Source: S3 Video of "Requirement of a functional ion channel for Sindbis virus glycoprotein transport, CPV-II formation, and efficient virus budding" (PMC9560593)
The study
Sindbis virus is an enveloped alphavirus. Its 6K is a small membrane protein thought to form ion channels. The authors delete 6K, replace it with ion channels from other viruses, or tag it, and examine virus release, envelope glycoprotein transport and the membranes of infected cells.

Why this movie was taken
It is one of a set that compares tagged 6K with markers of different cell compartments. BHK-15 (baby hamster kidney) cells were transfected with mCherry-SEC61B (red, marker of the endoplasmic reticulum, ER) and infected at an MOI of 5 with a Sindbis virus carrying the fluorescent protein miniSOG at the N-terminus of 6K (green). Overlap of red and green appears yellow. Live confocal imaging with a 60x oil objective at 37 °C, 12 h after infection; single merged panel. The printed clock runs from about 7 s to 3 min 2 s over 170 frames, so about 1 s per frame on average. Scale bar 10 µm.

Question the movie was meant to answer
Where is 6K in a living infected cell relative to the ER marker, and how does its signal behave over time?

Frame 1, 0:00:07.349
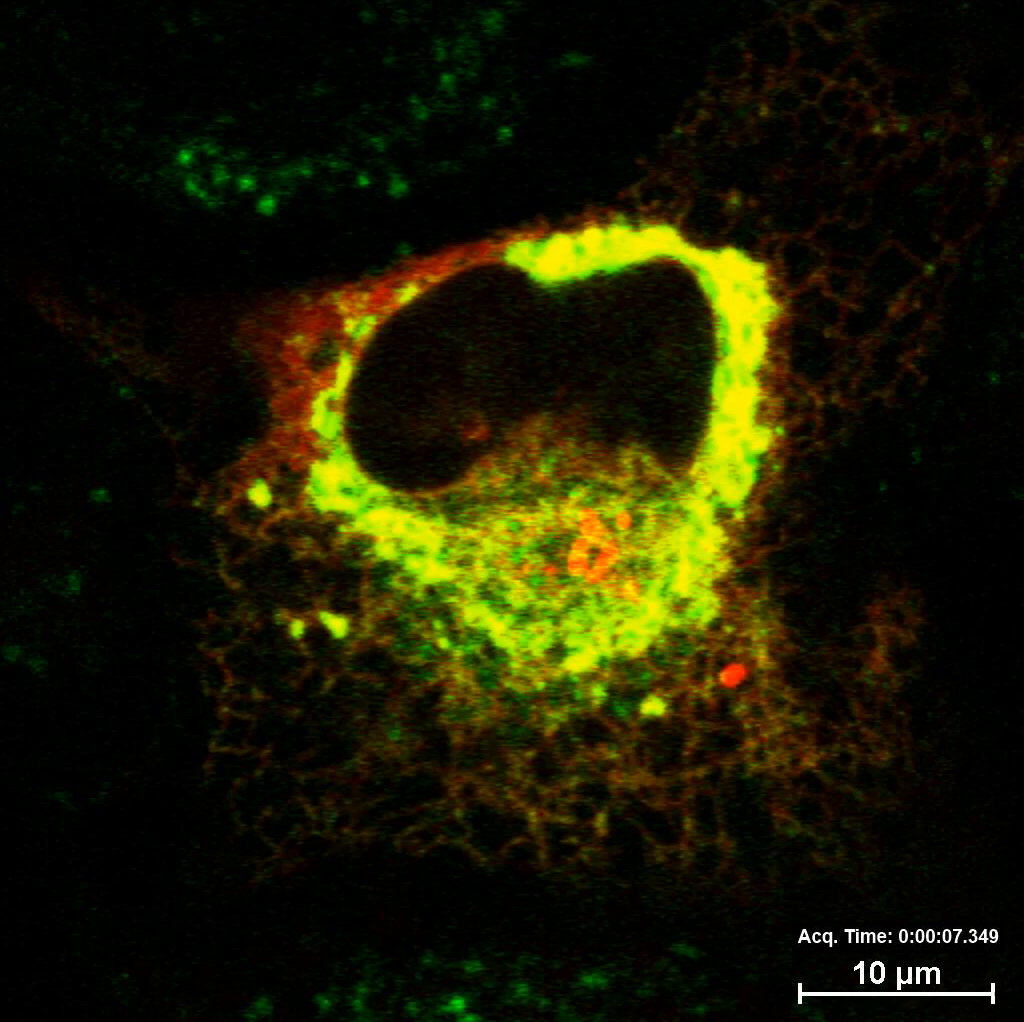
This BHK cell is making Sindbis envelope proteins, and its ER is where 6K enters membranes. From other work, ribosomes at the ER translate a polyprotein in which 6K lies between the glycoproteins E2 and E1. Host signal peptidase cuts it free, and the spikes travel through the Golgi to the plasma membrane, where virus buds. SEC61B, part of the ER translocon, marks the starting compartment; the movie asks whether miniSOG-6K stays there or moves on. Uncleaved precursor would also carry the tag, and so could TF, the minor frameshift product that shares 6K's N-terminus (PMC5580485).

At 12 h, 6K is concentrated with SEC61B in dense ER around the indented nucleus, though signal there is near saturation, so relative amounts are unreliable. The tubular ER network reaching the periphery carries SEC61B with much weaker 6K, and ER flanking one side of the nucleus is SEC61B-rich but 6K-poor, so the two proteins are not distributed in proportion. Beside the nuclear indentation, probably the Golgi region, 6K-dominant spots intermingle with SEC61B-rich ring-like structures, perhaps remodelled ER or overexpression artefacts. Several compact bodies farther out carry both proteins, and one is mostly SEC61B. Neighbouring cells show spots without SEC61B: they may be infected but untransfected, or show flavin autofluorescence. One frame cannot reveal trafficking.

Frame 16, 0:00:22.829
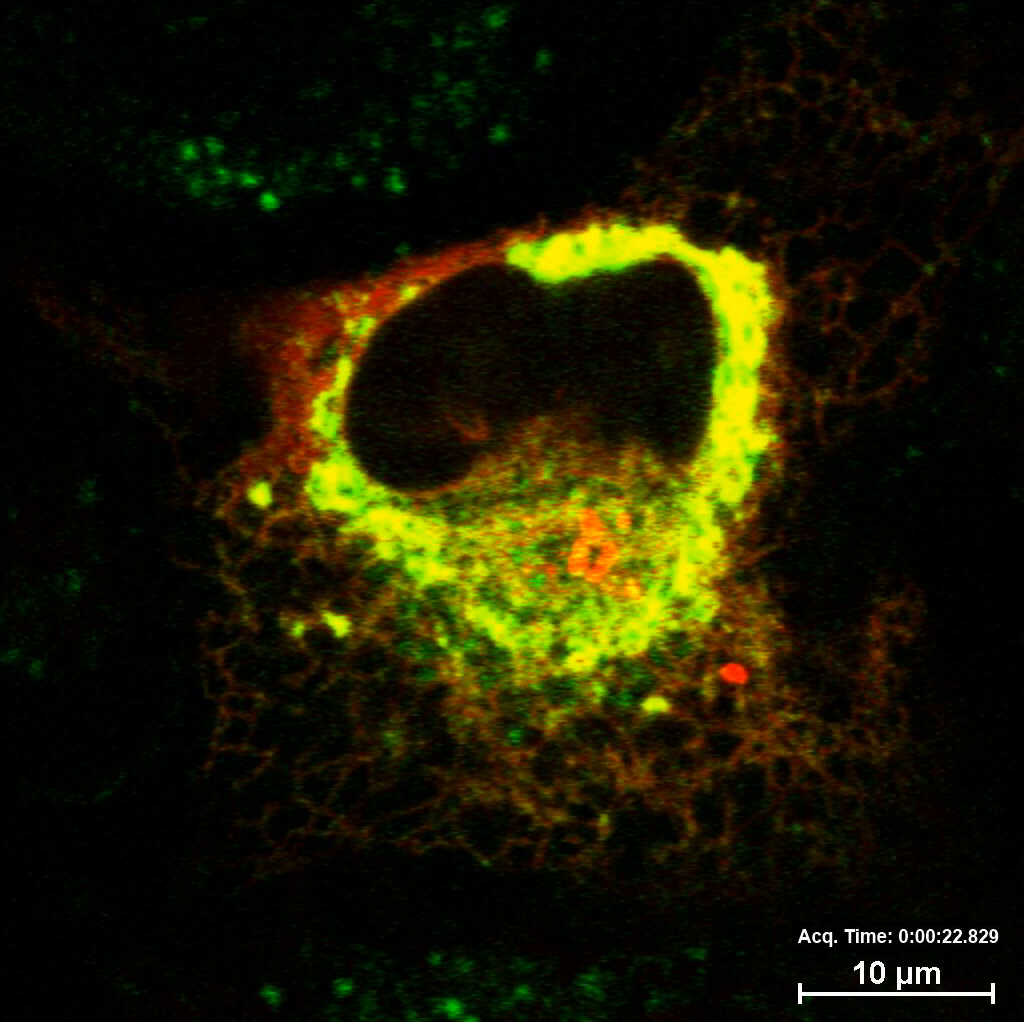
The infected cell keeps its main 6K pool in the dense perinuclear ER over these 15 s, while thinner membranes around it remodel. The 6K signal already slips by 5-7% in dense ER and lower tubules while SEC61B holds. Loss with no gain elsewhere fits miniSOG bleaching better than export. Peripheral SEC61B-labelled tubules shift and redraw some of their polygons, so this ER is still dynamic late in infection; in other cells, motors and membrane fusion drive such changes.

At the outer edge of the dense ER, a small 6K-rich spot with little SEC61B becomes distinct partway through the interval and remains to its end. Farther out among the tubules, a diffuse 6K patch gathers into a second compact spot. These may be post-ER carriers or endosomes, but either could have drifted into focus, and departure from the ER was not seen. The SEC61B-rich rings and compact bodies barely move, which fits stable membrane accumulations better than rapidly travelling carriers. The small SEC61B ring within the nuclear outline opens into a short strand, probably ER in a nuclear fold or crossing the nucleus. Without net redistribution, retention and balanced turnover of 6K remain indistinguishable.

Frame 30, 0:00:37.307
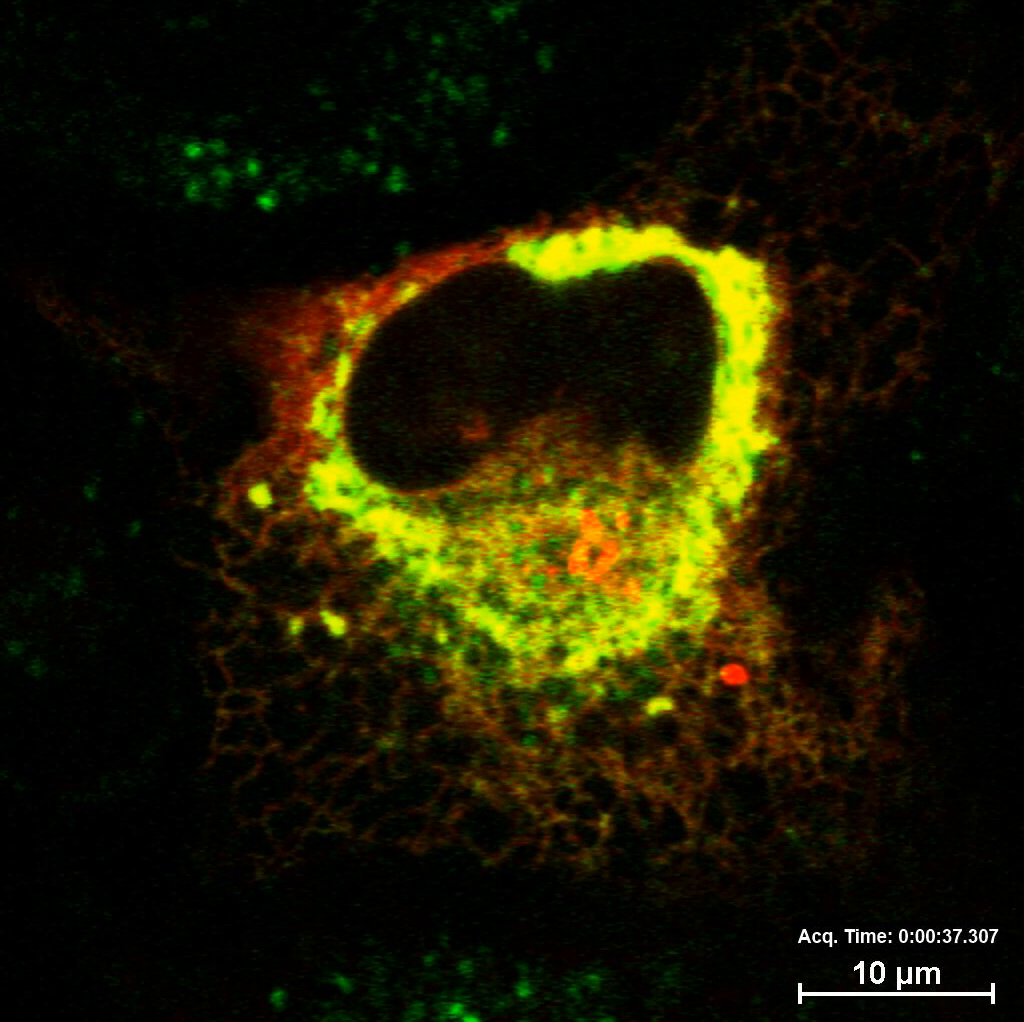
The infected cell again holds its main 6K pool in the dense perinuclear ER, with no visible redistribution over these 14 s, although 6K signal there slips another 5% or so while SEC61B holds, again as bleaching would do. The peripheral SEC61B network keeps rearranging: several polygons beneath the dense ER and along the cell's lower edge change outline, while the tubules stay poor in 6K. Membrane remodelling and bulk 6K redistribution are therefore separate here, perhaps because 6K is preferentially retained in dense ER.

The 6K-rich spot noted at the pool's edge weakens from about 0:26. Fainter 6K signal lies 0.7-0.8 µm farther out at the end; it may be the same structure creeping outward, but the link is blurred, so loss of focus remains possible. Beside the nuclear indentation, at least two small 6K-rich spots hold position to within about 0.3 µm, better suited to anchored compartments than to carriers. The SEC61B rings and compact bodies among and beyond them also stay nearly in place. The SEC61B strand within the nuclear outline becomes compact again, so its opening was reversible, as expected for flexible ER or a shifting optical section.

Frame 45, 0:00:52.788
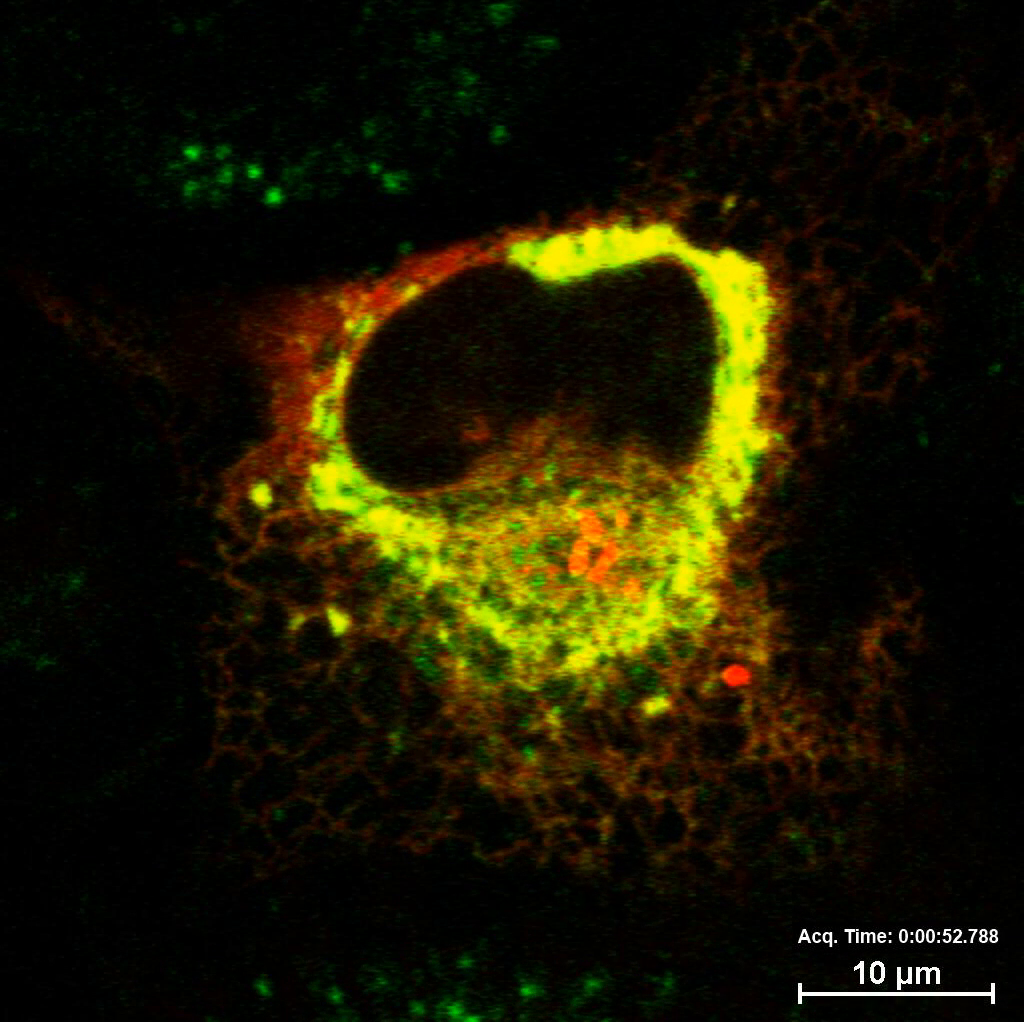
The infected cell still keeps most of its 6K in the dense perinuclear ER. The pool's outline holds over these 15 s, but its 6K signal keeps slipping by about 5% while SEC61B does not, so steady outline should not be read as steady amount; continued bleaching is the likeliest cause.

The clearest 6K event lies beyond the pool, among the tubules nearest its lower edge. A 6K-rich, SEC61B-poor spot there grows steadily more distinct, roughly doubling its contrast, and creeps about 0.5 µm toward the periphery, ending about 3 µm from the pool. A second spot among the tubules farther along the flank stays compact and nearly still. Both could be endosomes or slow post-ER carriers. The creeping spot can be followed continuously here, but not back into the dense ER, and focus may add to its brightening.

The compact bodies carrying both proteins shift by less than a micrometre and change outline slightly. Two of them share a SEC61B strand around an open ER polygon, so these bodies are probably connected or tethered to the network rather than free carriers. The SEC61B-rich rings keep their grouping beside the nuclear indentation, while peripheral tubules continue to remodel with little 6K.

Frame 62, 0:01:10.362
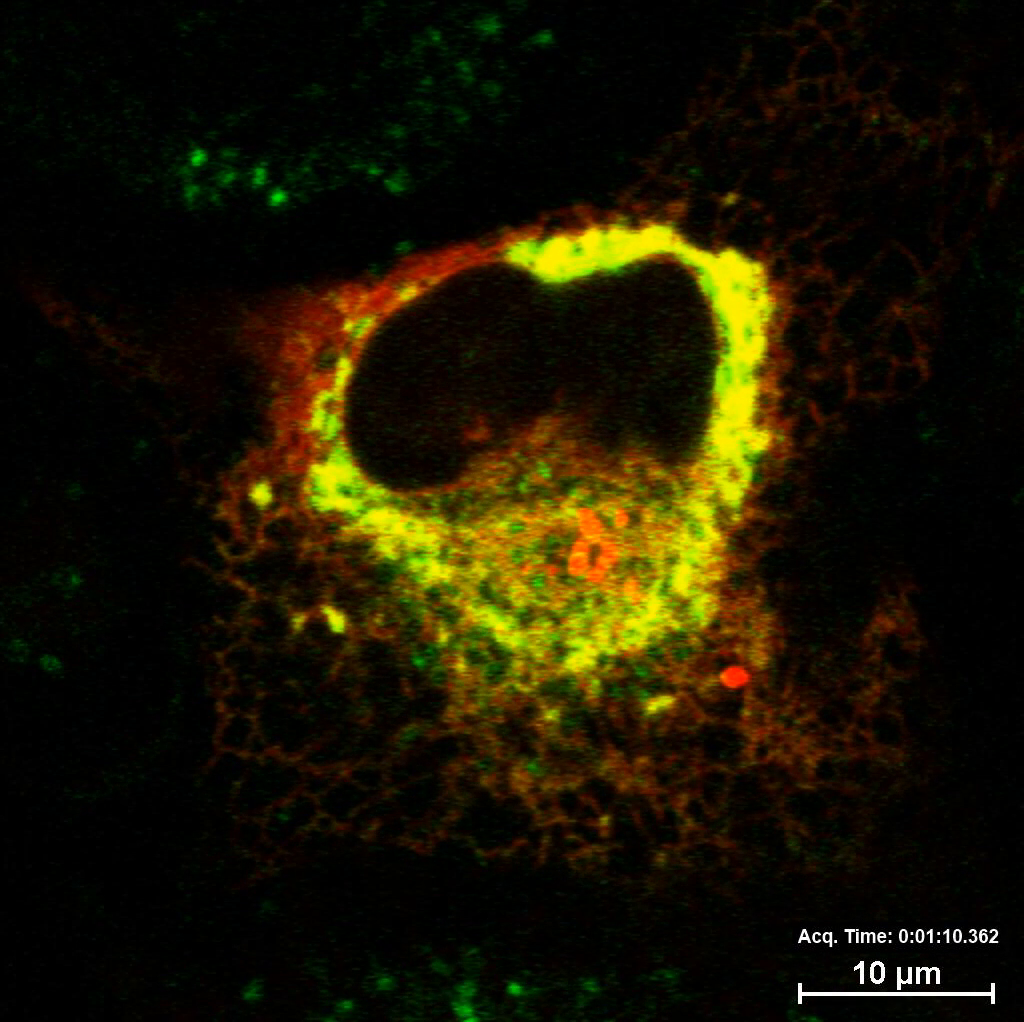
The infected cell still holds its main 6K pool in the dense perinuclear ER, in the same place though about 6% dimmer after these 17 s, so retention and balanced turnover remain equally possible beneath the bleaching.

The 6K-rich, SEC61B-poor spot among the lower tubules continues outward by another 0.7 µm to about 3.5-4 µm beyond the pool, stays bright for most of the interval, then stops and dims in the last few seconds. Across this interval and the one before, it creeps about 1.3 µm in 30 s, roughly 0.04 µm/s, far slower than typical motor-driven vesicle runs. Its persistence makes noise an unlikely explanation, and it strengthens the case that some 6K occupies small structures distinct from SEC61B-rich ER. A tethered endosome or a structure dragged by remodelling tubules fits this pace better than a carrier on a long run, although its first origin is unseen and its dimming may reflect focus.

The SEC61B-rich rings stay together beside the nuclear indentation while their outline becomes slightly more continuous, so these membranes are deformable but stably positioned. Peripheral tubules redraw some polygons, including on the lower flank, without visibly gaining 6K.

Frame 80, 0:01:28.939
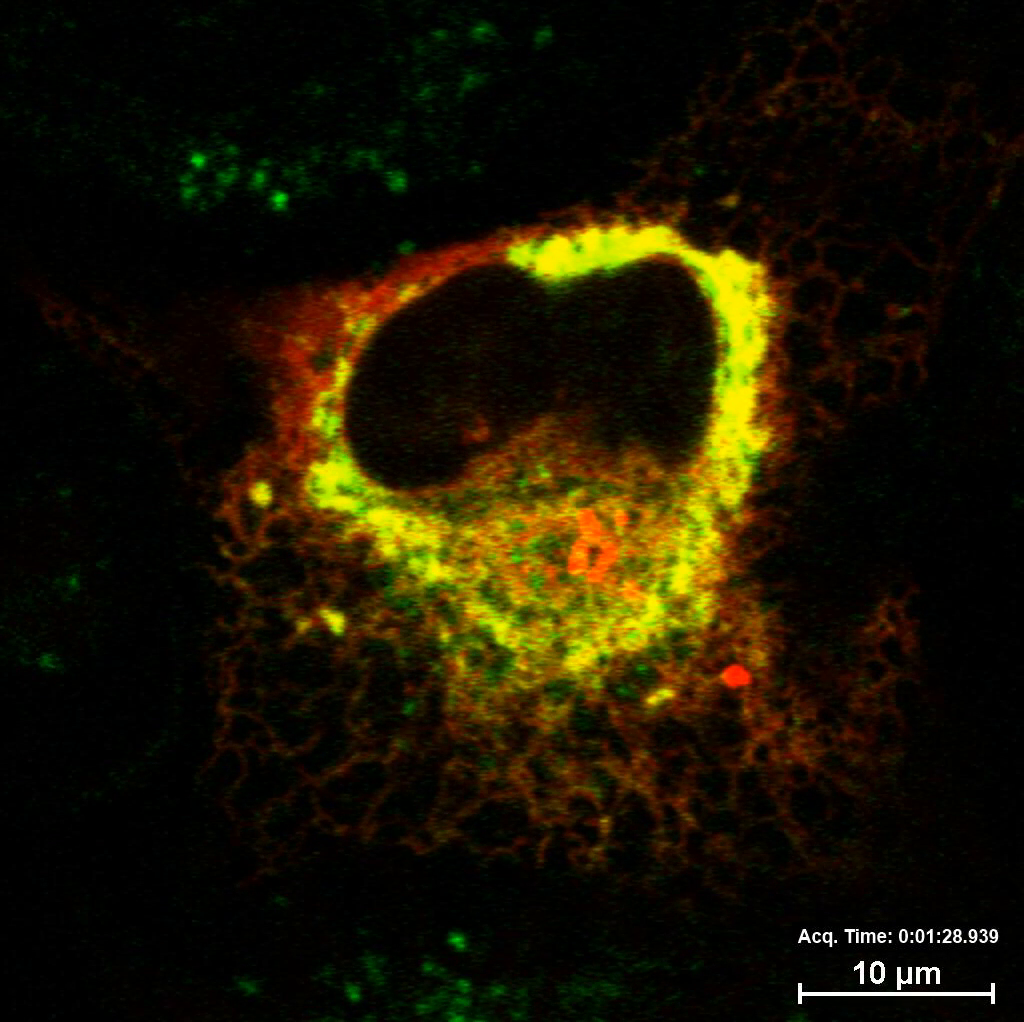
The infected cell's clearest change is in its peripheral ER. Below the dense pool, crowded SEC61B membrane gradually resolves over these 18 s into fewer, more distinct strands around wider gaps. Tubules there are probably sliding, fusing and pulling open polygons. A slight focus shift could contribute, but the nuclear and dense-ER outlines hold, which argues against a large one. The redrawn tubules still carry little 6K, so fresh remodelling does not visibly draw it out of the main pool, whose signal continues its slow, even fade.

Among the tubules outside the pool's flank, a 6K-rich, SEC61B-poor patch spreads in mid-interval and then resolves into two compact spots: a brighter one just over 1 µm nearer the pool and a fainter one slightly farther out. Both are present together at the end, so this is not one carrier moving inward; an endosome dividing, two overlapping compartments separating, or a change of focus would all fit. Other small 6K spots near the pool's edge fade without a traceable path, while the SEC61B rings and dual-labelled bodies stay anchored.

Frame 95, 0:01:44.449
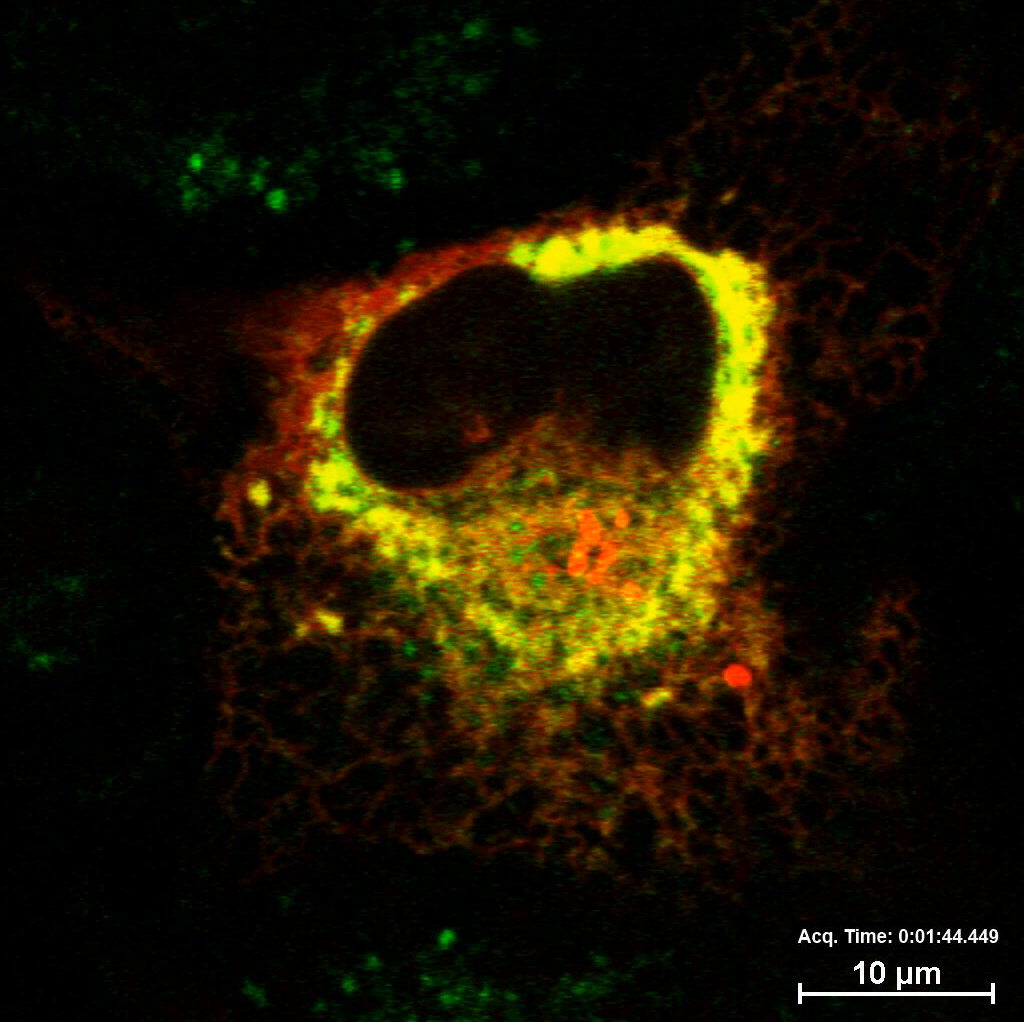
The infected cell's anchored 6K spots become easier to see inside the cup beside the nuclear indentation. At least two 6K-rich, SEC61B-poor spots next to the SEC61B rings, present there in earlier intervals too, keep their positions to within about 0.3 µm. They hold their signal overall while the ER around them fades another 5% or so. That persistence suggests real compartments, perhaps Golgi elements or endosomes that 6K or its tagged precursor has reached, but without a Golgi marker their identity is a guess, and flavin autofluorescence is another possibility.

The brighter 6K spot among the tubules outside the pool's flank stays almost still for about 8 s, then fades. Spots 2-3 µm nearer the dense ER are evident at the end, but one of them was already visible beside it, so inward motion gains no support. SEC61B tubules below the pool keep redrawing polygons; the gaps that opened before largely persist, and another begins to open just outside the pool's flank. The main 6K pool and dual-labelled bodies hold their places while their 6K signal declines.

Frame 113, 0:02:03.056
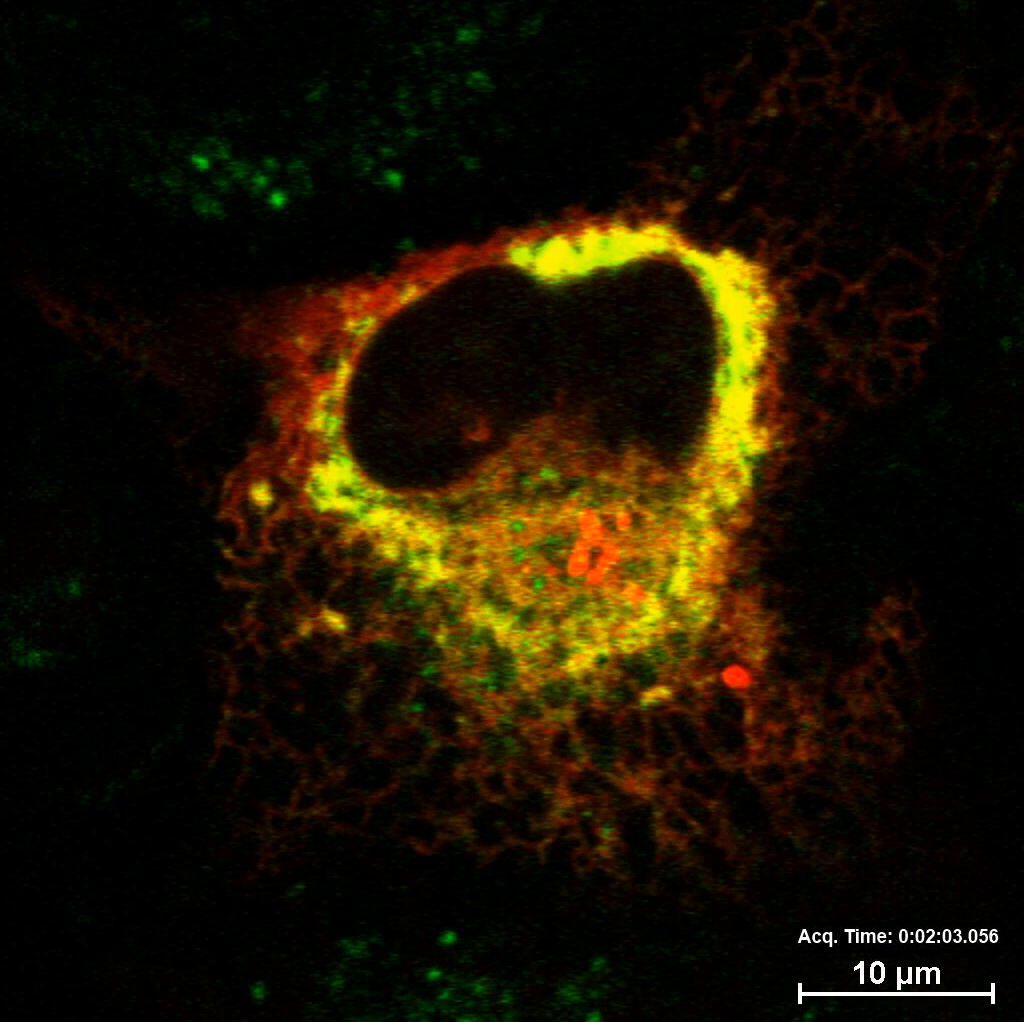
The infected cell keeps a small share of its 6K in discrete, SEC61B-poor structures, while the main pool stays in the dense perinuclear ER, fading by another 6% or so over these 18 s with SEC61B steady. Inside the cup, the 6K spots beside the SEC61B rings have now held their positions for more than a minute and a half. This favours anchored compartments, such as Golgi elements or endosomes, over passing carriers.

Far out among the lower tubules, a faint 6K spot lasts through the interval and creeps about 1 µm toward the periphery, onto a tubule node that carries both proteins. Another becomes distinct just outside the pool's flank from about the middle of the interval and remains in place. Two spots lie 2-3 µm closer to the pool, but both are still there as it becomes distinct, so it did not run out from either; it may have shifted less than a micrometre from a faint signal beside it, or come into focus.

Peripheral SEC61B tubules keep redrawing polygons below and beside the nucleus without gaining 6K, and the gap outside the pool's flank opens further.

